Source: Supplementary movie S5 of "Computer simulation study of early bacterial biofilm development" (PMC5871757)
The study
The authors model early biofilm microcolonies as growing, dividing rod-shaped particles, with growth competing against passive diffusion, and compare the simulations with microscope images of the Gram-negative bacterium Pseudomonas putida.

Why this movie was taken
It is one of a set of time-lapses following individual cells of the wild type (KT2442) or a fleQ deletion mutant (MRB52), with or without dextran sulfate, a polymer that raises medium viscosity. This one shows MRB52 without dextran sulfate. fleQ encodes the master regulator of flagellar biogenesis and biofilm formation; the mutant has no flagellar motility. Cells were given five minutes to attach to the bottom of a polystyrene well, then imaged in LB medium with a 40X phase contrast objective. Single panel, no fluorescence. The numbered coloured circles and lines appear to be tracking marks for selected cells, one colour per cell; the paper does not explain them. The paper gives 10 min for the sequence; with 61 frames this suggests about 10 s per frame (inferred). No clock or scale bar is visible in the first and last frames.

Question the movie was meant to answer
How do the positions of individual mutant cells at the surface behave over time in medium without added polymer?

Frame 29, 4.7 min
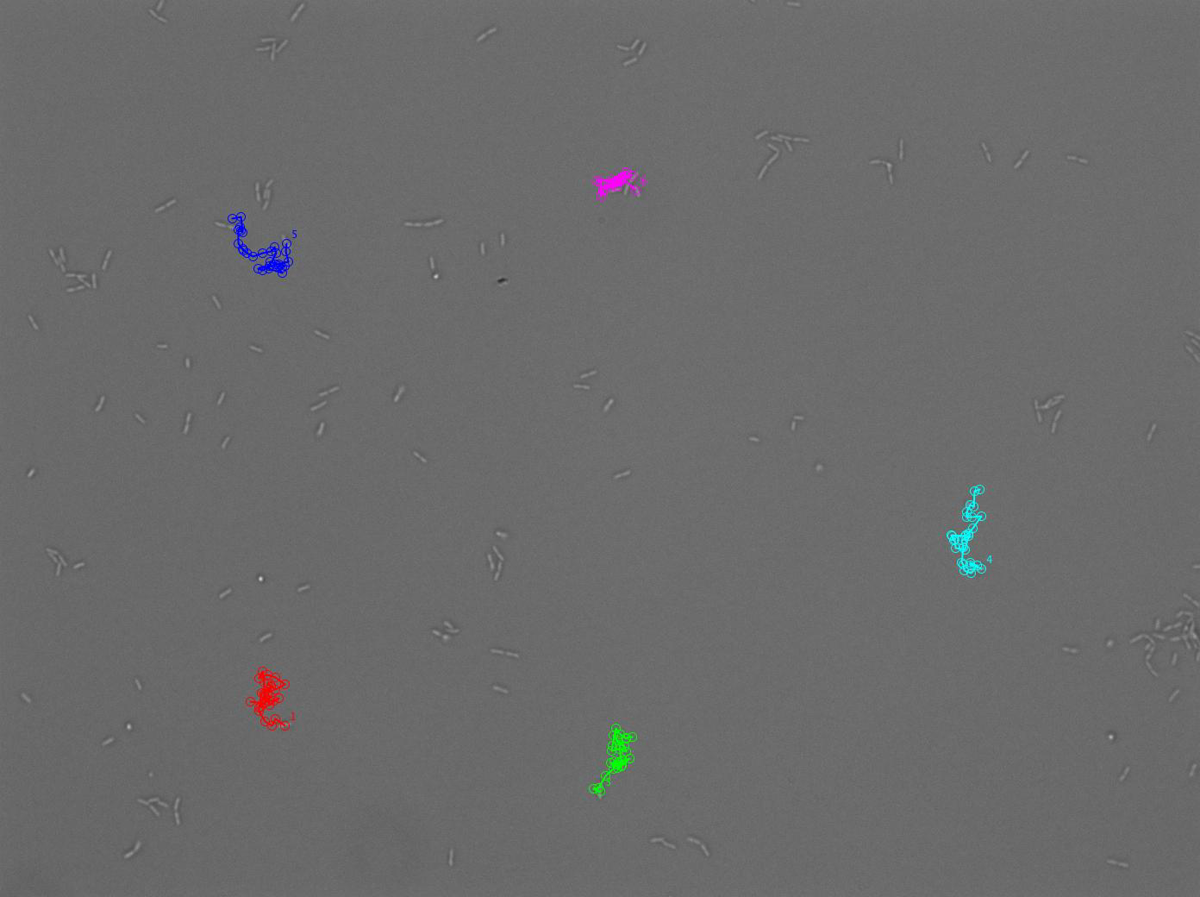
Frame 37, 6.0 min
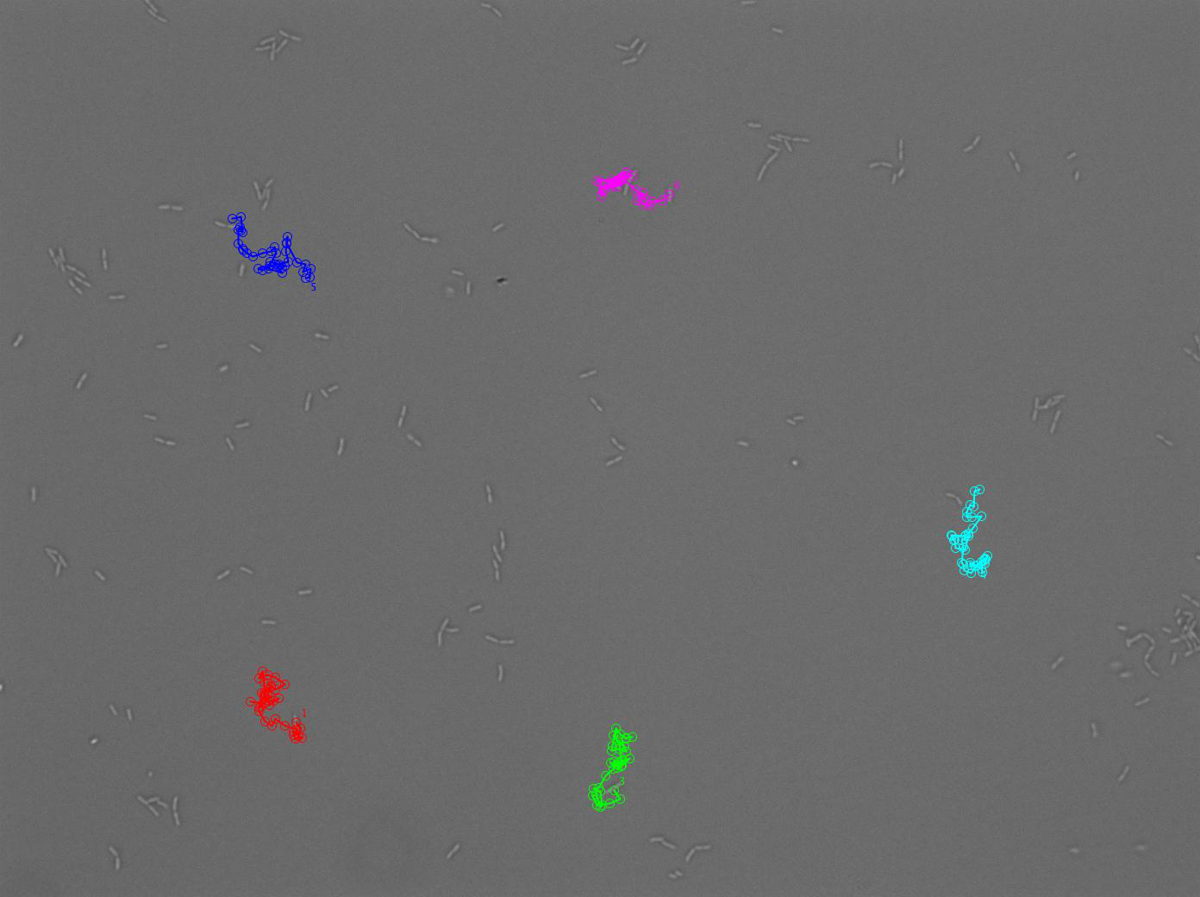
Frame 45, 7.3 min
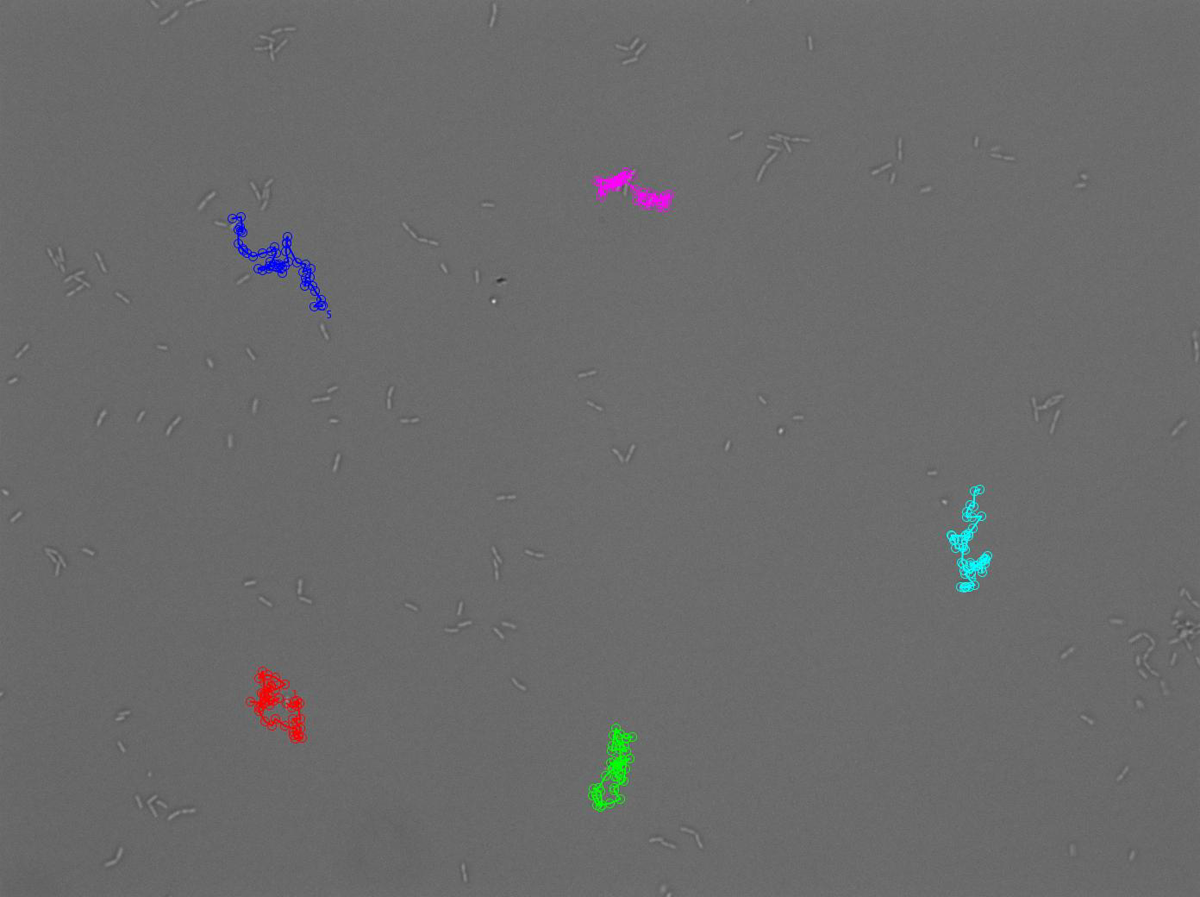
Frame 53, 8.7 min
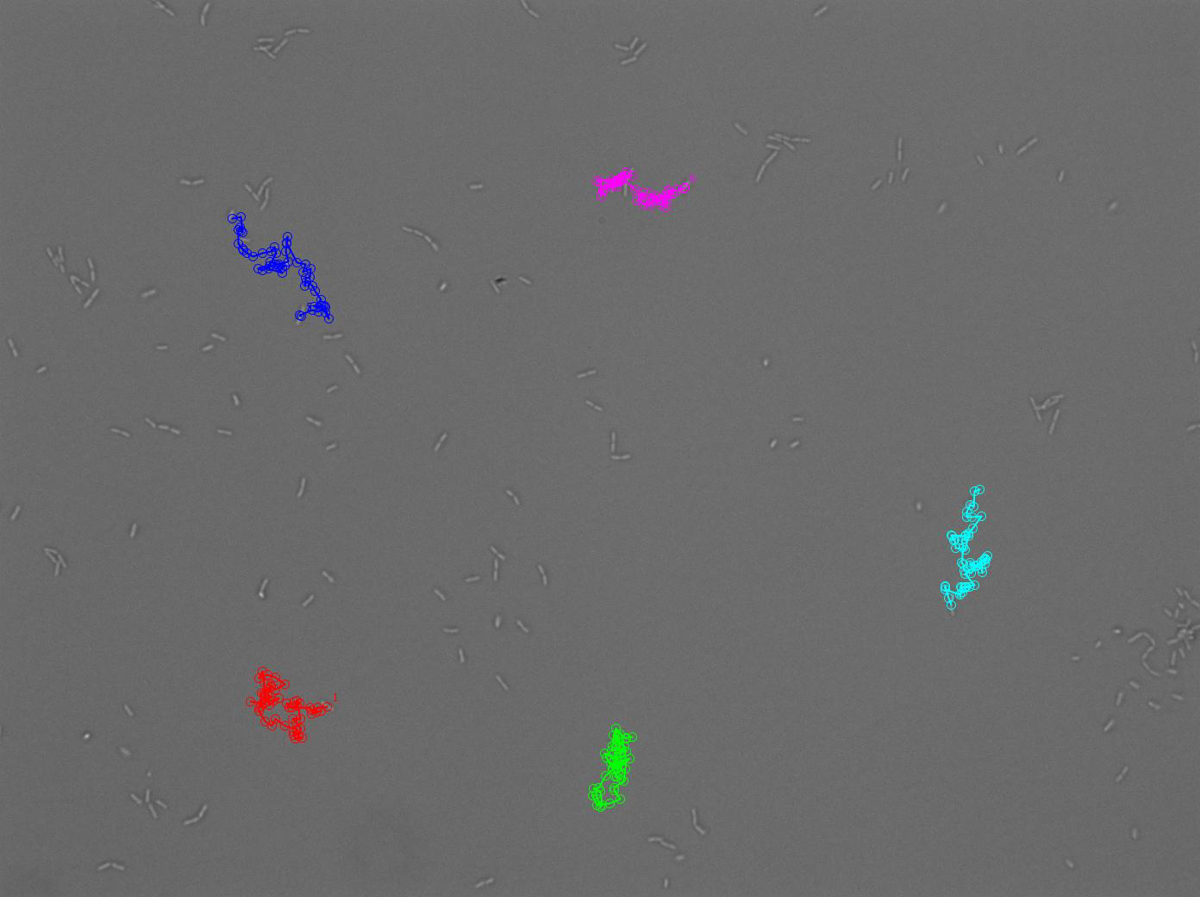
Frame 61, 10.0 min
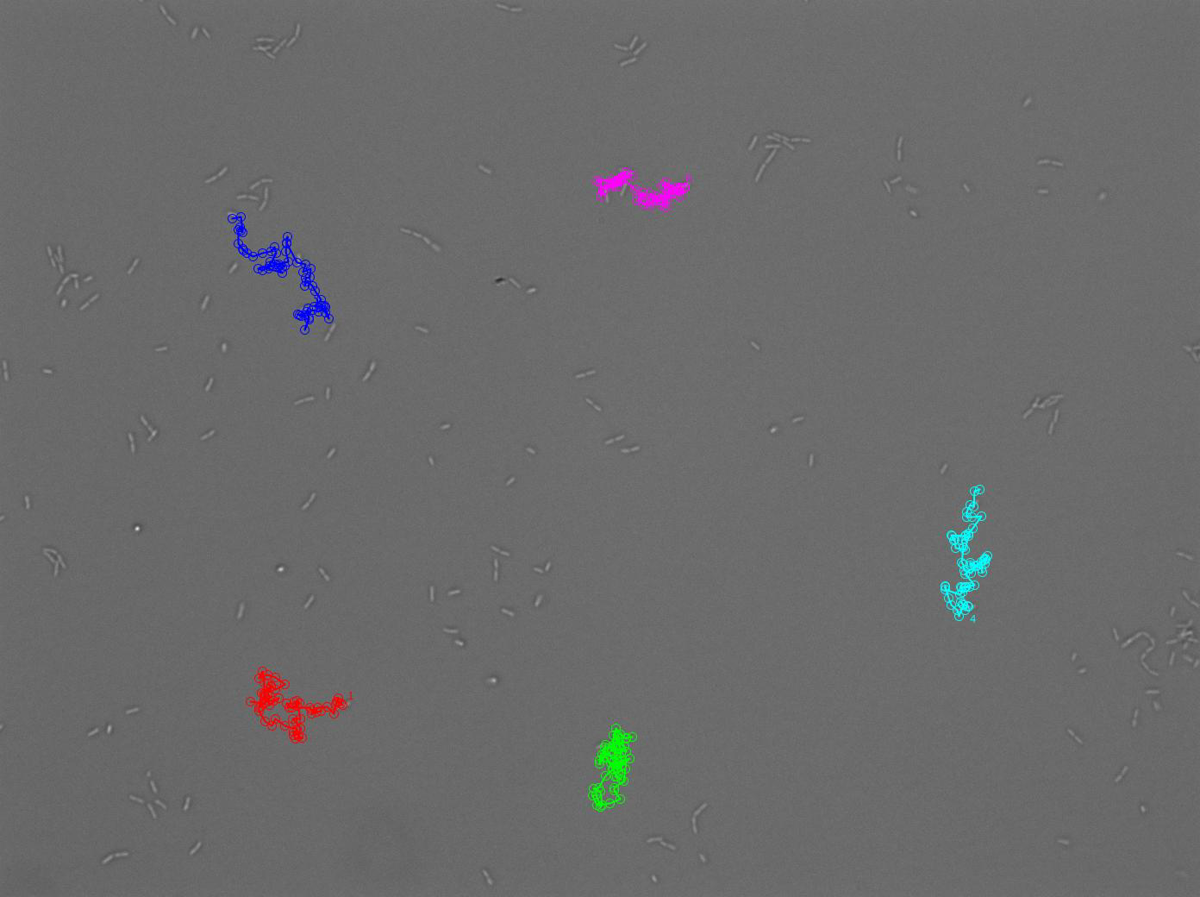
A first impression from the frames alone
Two cells that were apart meet and then stay joined as a flexible, hinge-like pair. Seen: up to about 5.3 min the two cells are separate. One is the solitary rod visible near the right edge since the start; the other leaves the group above at about 3.7 min. They come end to end at about 5.7 min and touch by 6.0 min. They then fold, straighten, open the other way and make an L, with no clear parting up to at least 8.7 min. This revises notes 8 and 9, which suggested an unfinished division for this V-shaped pair. Established: free rods stepping about two thirds of a rod length per ten seconds should drift apart quickly. Inference: the poles may be sticky to each other even without FleQ, so a hinge does not prove that two cells are sisters. Small groups could then form by chance capture as well as by growth.

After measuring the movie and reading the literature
Two wandering bacteria meet but repeatedly separate
In one pair of free-drifting mutant bacteria, the cells start apart, meet and linger near each other for four minutes, but full-rate frames show them clearly apart in 7 of the last 25 frames, so they are not durably joined.

What could not be tested comes first. One pair was measured. Whether its lingering exceeds chance across the population was not settled, because the automatic encounter list contains identity errors and crowded regions. The other movies opened cannot help: cells scarcely move in S3 and S6, and S2 is sampled every two minutes.

The reader saw two fleQ-mutant cells, apart for over five minutes, come together and then act as a hinged pair. The first half is right. One rod was alone from the first frame; the other left a three-cell group at frame 22. Fitting both rods in every frame gives gaps of at least 38 px until frame 34, 12.6 px at 5.7 min and near-contact at 6.2 min. They are not a dividing cell caught midway.

The second half fails at full rate. From frame 37 on, 7 of 25 frames have gaps of 12 px or more, including 6.3 and 8.5 min, inside the period said to show no parting. The pair forms one connected object in 8 of 25 frames. A constricted pair that stays linked never exceeded 8.1 px in 19 sampled frames; the focal pair did in 13 of 25. Contact shifts from poles to flanks, and a V flips its closed side within ten seconds. The first reader's sampled stills missed most partings (inference).

Is the lingering remarkable? Here the evidence is mixed and partly against me. Independent hard rods starting from the frame-37 geometry give as many close frames in about 11% of runs at a 3-px step, 4% at 4 px, 1% at the pair's own 5.7 px, and 0.1% or less at 7-8 px, near the population value of 7.7 px. A looser dwell test gives 31%, 9% and 1.3% at 4, 5.7 and 7.7 px. The pair also stayed within 8.5 px for 11 consecutive frames. Against reading this as adhesion, the case was chosen from 67 candidate encounters, the null omits surface sticking and hydrodynamic slowing, and the two cells' steps are only weakly correlated (p 0.13). I put simple re-encounter at about 70% and a weak transient attraction at about 27%; a durable sticky pole is effectively excluded for this pair.

The source paper reports Brownian wandering of this mutant and models excluded volume only; Fig. 6 shows just start and end positions. A related fleQ mutant showed Brownian motion on polystyrene and no detectable aggregation in liquid (PMC5026340). Nothing new is established. The caution that a V-shaped pair need not be a dividing cell stands.

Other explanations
1. Weak, short-lived attraction on top of diffusion (about 27%). For: contact excess over the simple null at most step sizes; 11 consecutive close frames. Against: n = 1 chosen post hoc, null lacks surface sticking and hydrodynamic slowing, contact not site-specific; a related fleQ strain shows no detectable aggregation in liquid (PMC5026340).
2. Durable sticky-pole hinge, the reader's inference (about 2%). Against: gaps of 12 px or more in 7 of 25 frames and flank contacts.
3. Unfinished division (under 1%). Against: 38-74 px apart in frames 22-34. Remote kinship not excluded.
4. Local surface trapping or low mobility holding both cells nearby: counted within the leading account; untested. The lower cell moved little in frames 13-20 and 15% of isolated-cell steps are under 1 px.
5. Identity swap: not before contact (frame-by-frame view); possible during overlap at frame 46, but gaps are unaffected.

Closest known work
PMC5026340 (opened in passages), nearest: a fleQ insertion mutant (MRB35) of the same parent shows Brownian motion on polystyrene, no significant attachment over 16 h and no detectable aggregation in liquid. Same: diffusing fleQ cells at the surface. Differs: another fleQ allele; no pair analysis in the passages read.
PMC5871757 (source, opened in passages): same strain and movie, Brownian MRB52 cells, repulsion-only model.
PMC9243289 (abstract only): polymer-driven depletion aggregation of P. aeruginosa; no polymer was added here.
Left as new: nothing established; only an unproven excess of lingering in one pair.

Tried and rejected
Searched other regions for the pair before locating it. Connected-component counting failed as a link measure for the control, because the threshold splits constricted cells at the waist; replaced by the capsule gap. Automated encounter list: identity errors and crowding in its long tail, so not a population test. A second pair near (240, 575) appears to approach, part and re-approach in frames 28-57, but its identities were not verified and its list dwells are 7 frames. Correlated motion: not significant. S3, S6, S2 as controls: uninformative.

